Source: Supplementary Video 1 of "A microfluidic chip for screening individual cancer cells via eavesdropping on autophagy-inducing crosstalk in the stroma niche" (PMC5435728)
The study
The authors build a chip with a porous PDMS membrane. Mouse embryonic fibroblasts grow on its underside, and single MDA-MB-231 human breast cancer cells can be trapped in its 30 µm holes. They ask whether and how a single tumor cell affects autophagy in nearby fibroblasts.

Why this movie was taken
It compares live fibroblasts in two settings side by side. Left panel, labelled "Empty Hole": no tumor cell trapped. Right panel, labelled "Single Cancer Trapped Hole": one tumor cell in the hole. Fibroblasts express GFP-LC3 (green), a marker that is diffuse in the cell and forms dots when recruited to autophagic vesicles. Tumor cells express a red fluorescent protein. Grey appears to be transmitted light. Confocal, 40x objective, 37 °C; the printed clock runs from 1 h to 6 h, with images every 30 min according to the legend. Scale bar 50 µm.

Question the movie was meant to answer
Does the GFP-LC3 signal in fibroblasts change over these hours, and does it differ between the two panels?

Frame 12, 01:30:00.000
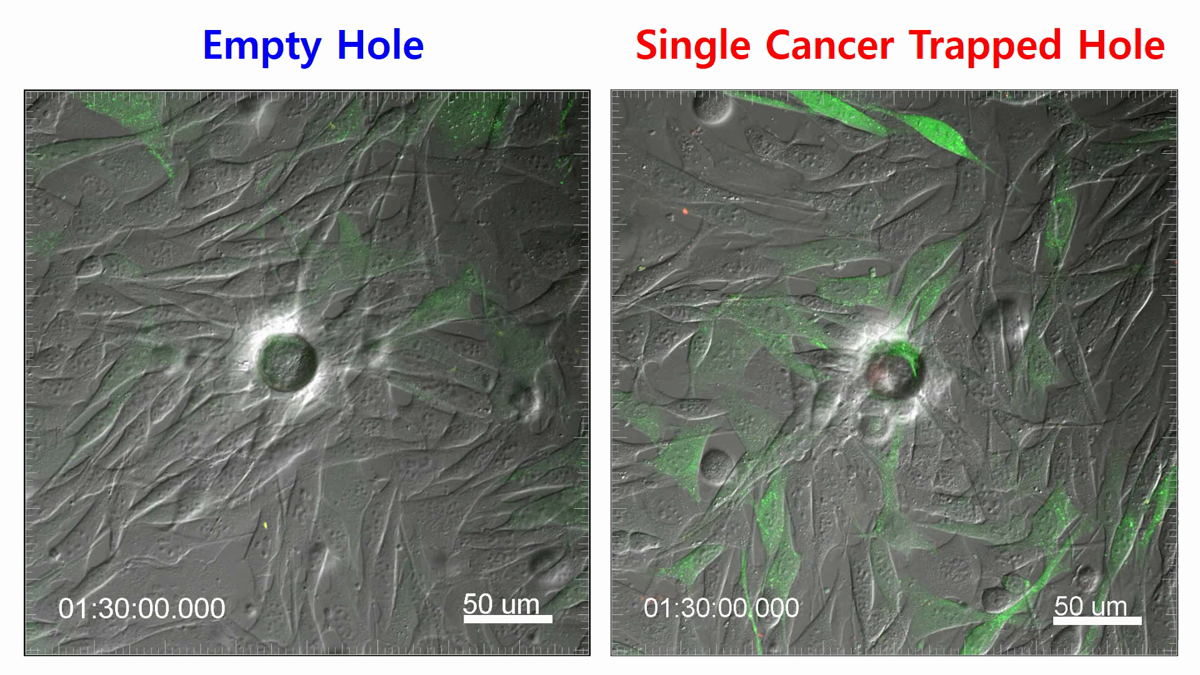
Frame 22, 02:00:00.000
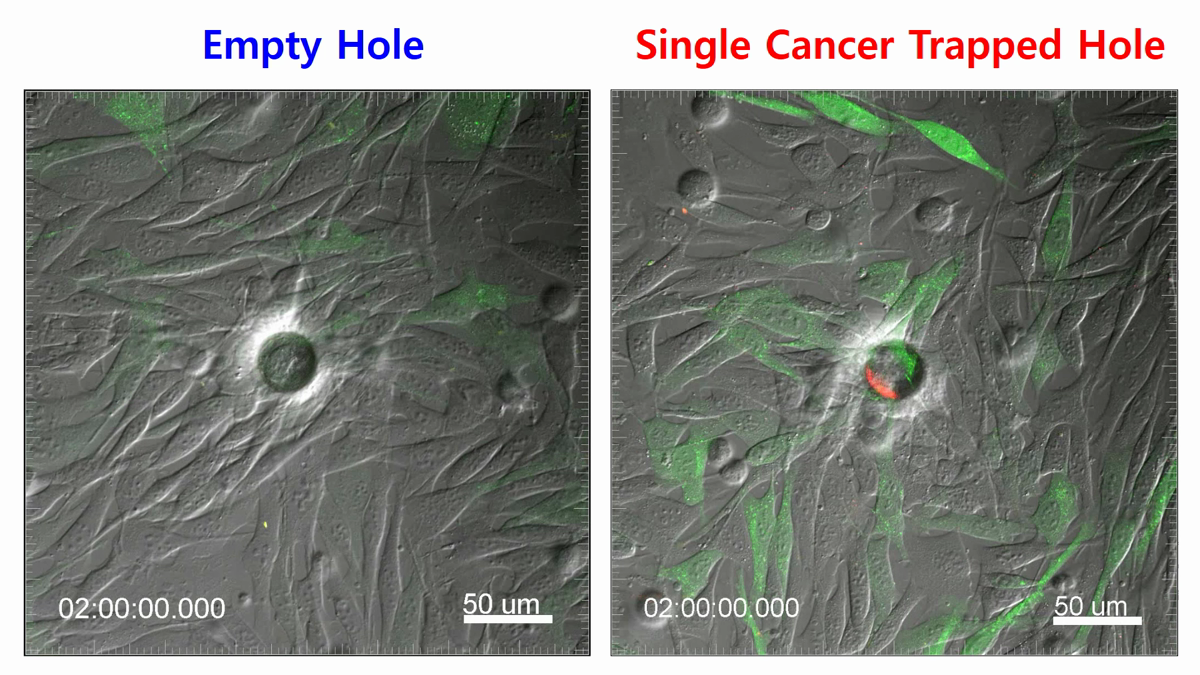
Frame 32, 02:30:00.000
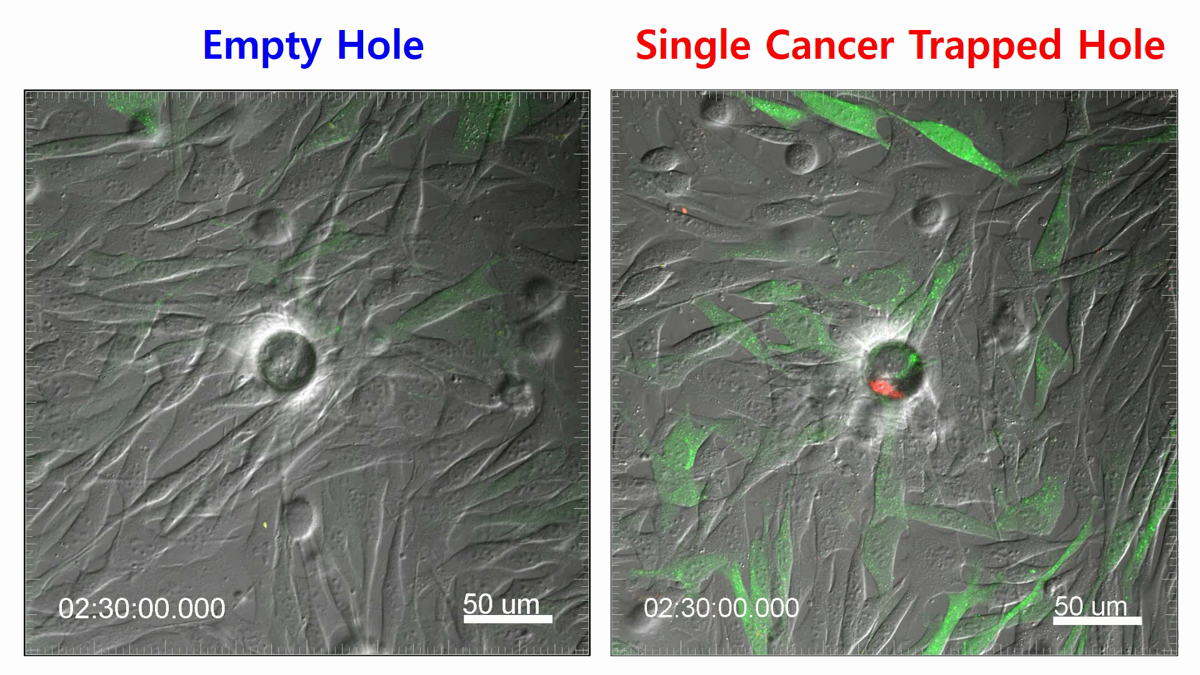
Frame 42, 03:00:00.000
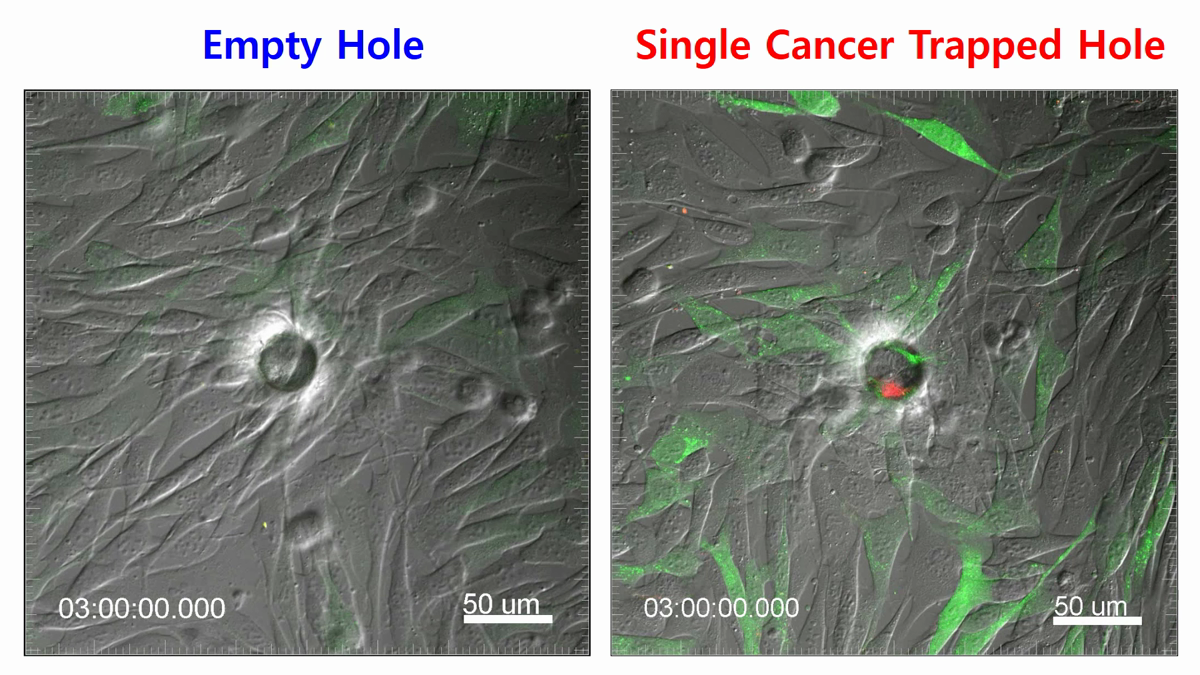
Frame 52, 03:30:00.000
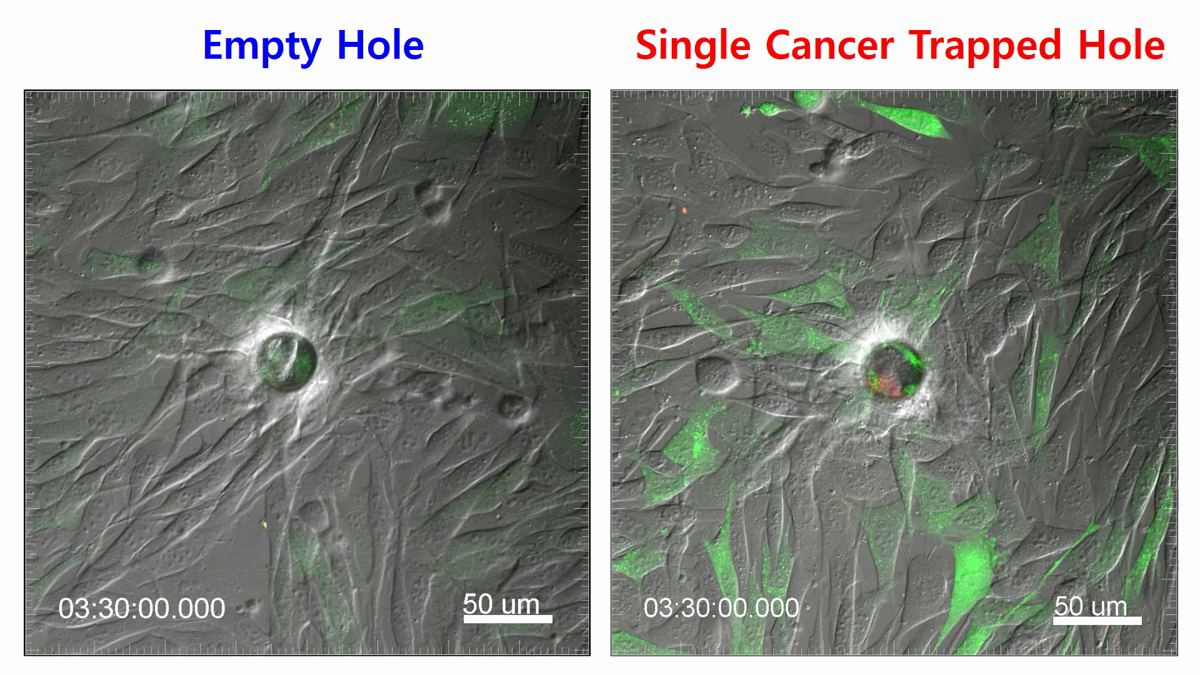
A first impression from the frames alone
Tumor cell and a fibroblast-like GFP-LC3 structure hold opposite walls of one hole while both shift. Seen: GFP-LC3 grows from a strand (1.5 h) to a patch (2 h), then a strand, a speckled rim and broad clumps on one side. The tumor reporter moves from a crescent to a compact wedge, then along the wall by 4 h, and mostly stays on the opposite side. By 5-6 h a gap separates the two signals in this plane. Inference: the two cells may avoid each other (contact repulsion), or each may simply fill the wall space the other leaves. If a fibroblast shares the hole, the assay includes possible direct contact and not only secreted signals. Depth is unresolved, so the separation could be only in this plane.

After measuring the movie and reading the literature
Green signal inside holes; avoidance not shown
Fibroblast-marker signal appears inside both filmed holes, with and without a tumor cell, and in the tumor-cell hole it overlaps the tumor signal midway before the two part, so one movie of one such hole gives no evidence that the cells avoid each other.

What the movie cannot settle comes first: there is no depth information, no marker proving cell identity, and only one hole with a tumor cell. Repulsion, packing and sectioning cannot be told apart, and the direct tests went against repulsion.

Each panel has eleven distinct images. In the occupied hole the centroids of tumor and fibroblast-marker signals lie 132-177 degrees apart at nine of nine times from 2 h. The tumor signal shifts from the lower to the left wall while the hole outline stays fixed within 0.1 pixel. So the first reader saw something real.

Yet centroids hide a second green patch. At 3.5, 4 and 4.5 h, 27%, 57% and 64% of red pixels are also green, more than the rest of the hole. Constant bleed-through does not explain this, because red is bright with little green at 2-3 h. A gap appears only at 5.5 and 6 h. Rotating the red region shows unusual exclusion at two of nine times, uncorrected. Mismatched times are just as opposed as matched ones (p = 0.92).

The empty hole is the best available comparison. It too contains green, 22% at 1 h and 8-21% at 3.5-6 h, so a tumor cell is not needed. But the two holes differ: green joins signal beyond the rim at nine of eleven times in the occupied hole at the lowest threshold (seven or eight by majority at stricter ones), and at one of eleven in the empty hole. Fibroblasts reaching in from the rim is thus supported for one hole and inferred for the other, where loose cells, debris or an out-of-plane link remain possible. Texture in the empty hole drops as green vanishes and returns with it, so focus may contribute. The hole is no greener than bright fibroblast areas.

The paper draws fibroblasts only beneath the membrane, although it says trapped cells contact the layer. Fig 5A shows green inside both an empty and an occupied hole without comment; some holes in Fig 5C show little. Fibroblast entry into larger PDMS pores is known (PMC3440599).

The fair conclusion is narrow: tumor and fibroblast-marker signals shared one filmed hole, so direct contact cannot be excluded there. The TGF-beta1 result is not undermined: conditioned medium works without tumor cells and knockdown lowers the response on the chip. Avoidance is about 5% likely.

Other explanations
(1) Active contact repulsion (about 5%). For: overlap at 3.5-4.5 h followed by gaps at 5.5-6 h, in one hole. Against: 7 of 9 times within the rotation null, p=0.92 for time pairing, shifting green also in the empty hole. (2) Passive packing without fibroblast movement: one hole cannot separate this from repulsion; it is compatible with the best account. (3) Depth or focus change as the main cause of the reshaping (about 15%). For: red goes from 0-6 px at 1-1.5 h to 510 px at 2 h; empty-hole texture and green fall and return together. Against: red shifts angle by about 85 deg with a fixed outline; though oblique sectioning could do part of that. (4) Debris, loose or dying cell (about 15%). For: clumps, yellow mixture, empty-hole green detached at 10 of 11 times. Against: rim continuity in the occupied hole. (5) Bleed-through or compression: green/red ratio in the red mask varies 0.07-0.63, so constant bleed-through does not explain the overlap; red saturation is at most 43 px.

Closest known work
Nearest: PMC3440599 (opened): fibroblasts migrate inside PDMS membrane pores, attach to the edge, span and slide. Same: cell class, material, rim attachment. Differs: 100-350 um pores, days to weeks, no tumor cell. PMC6590889 (opened): fibroblasts contact and tow MDA-MB-231 cells in 3D; same tumor line, opposite outcome to repulsion. PMC6589087 (opened): fibrosarcoma cells but not fibroblasts repelled by epithelial cells. PMC5161303, PMC3773336: abstracts only. PMC5435728: source, opened. Left as new: only that a 30 um hole holding a tumor cell also holds green signal which overlaps it and later separates, in 1 hole.

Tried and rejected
Avoidance by rotation null (2 of 9 times) and time-pairing null (p=0.92): rejected as shown. Constant bleed-through: rejected. Drift: rejected (<=0.1 px). My first wording that green strands reach in from rim cells in both holes: tested in a check, held in the occupied hole (threshold dependent), failed in the empty hole at 10 of 11 times. My first wording "far above field": narrowed, since bright field regions match it. Positions in published stills were too small and few to measure.

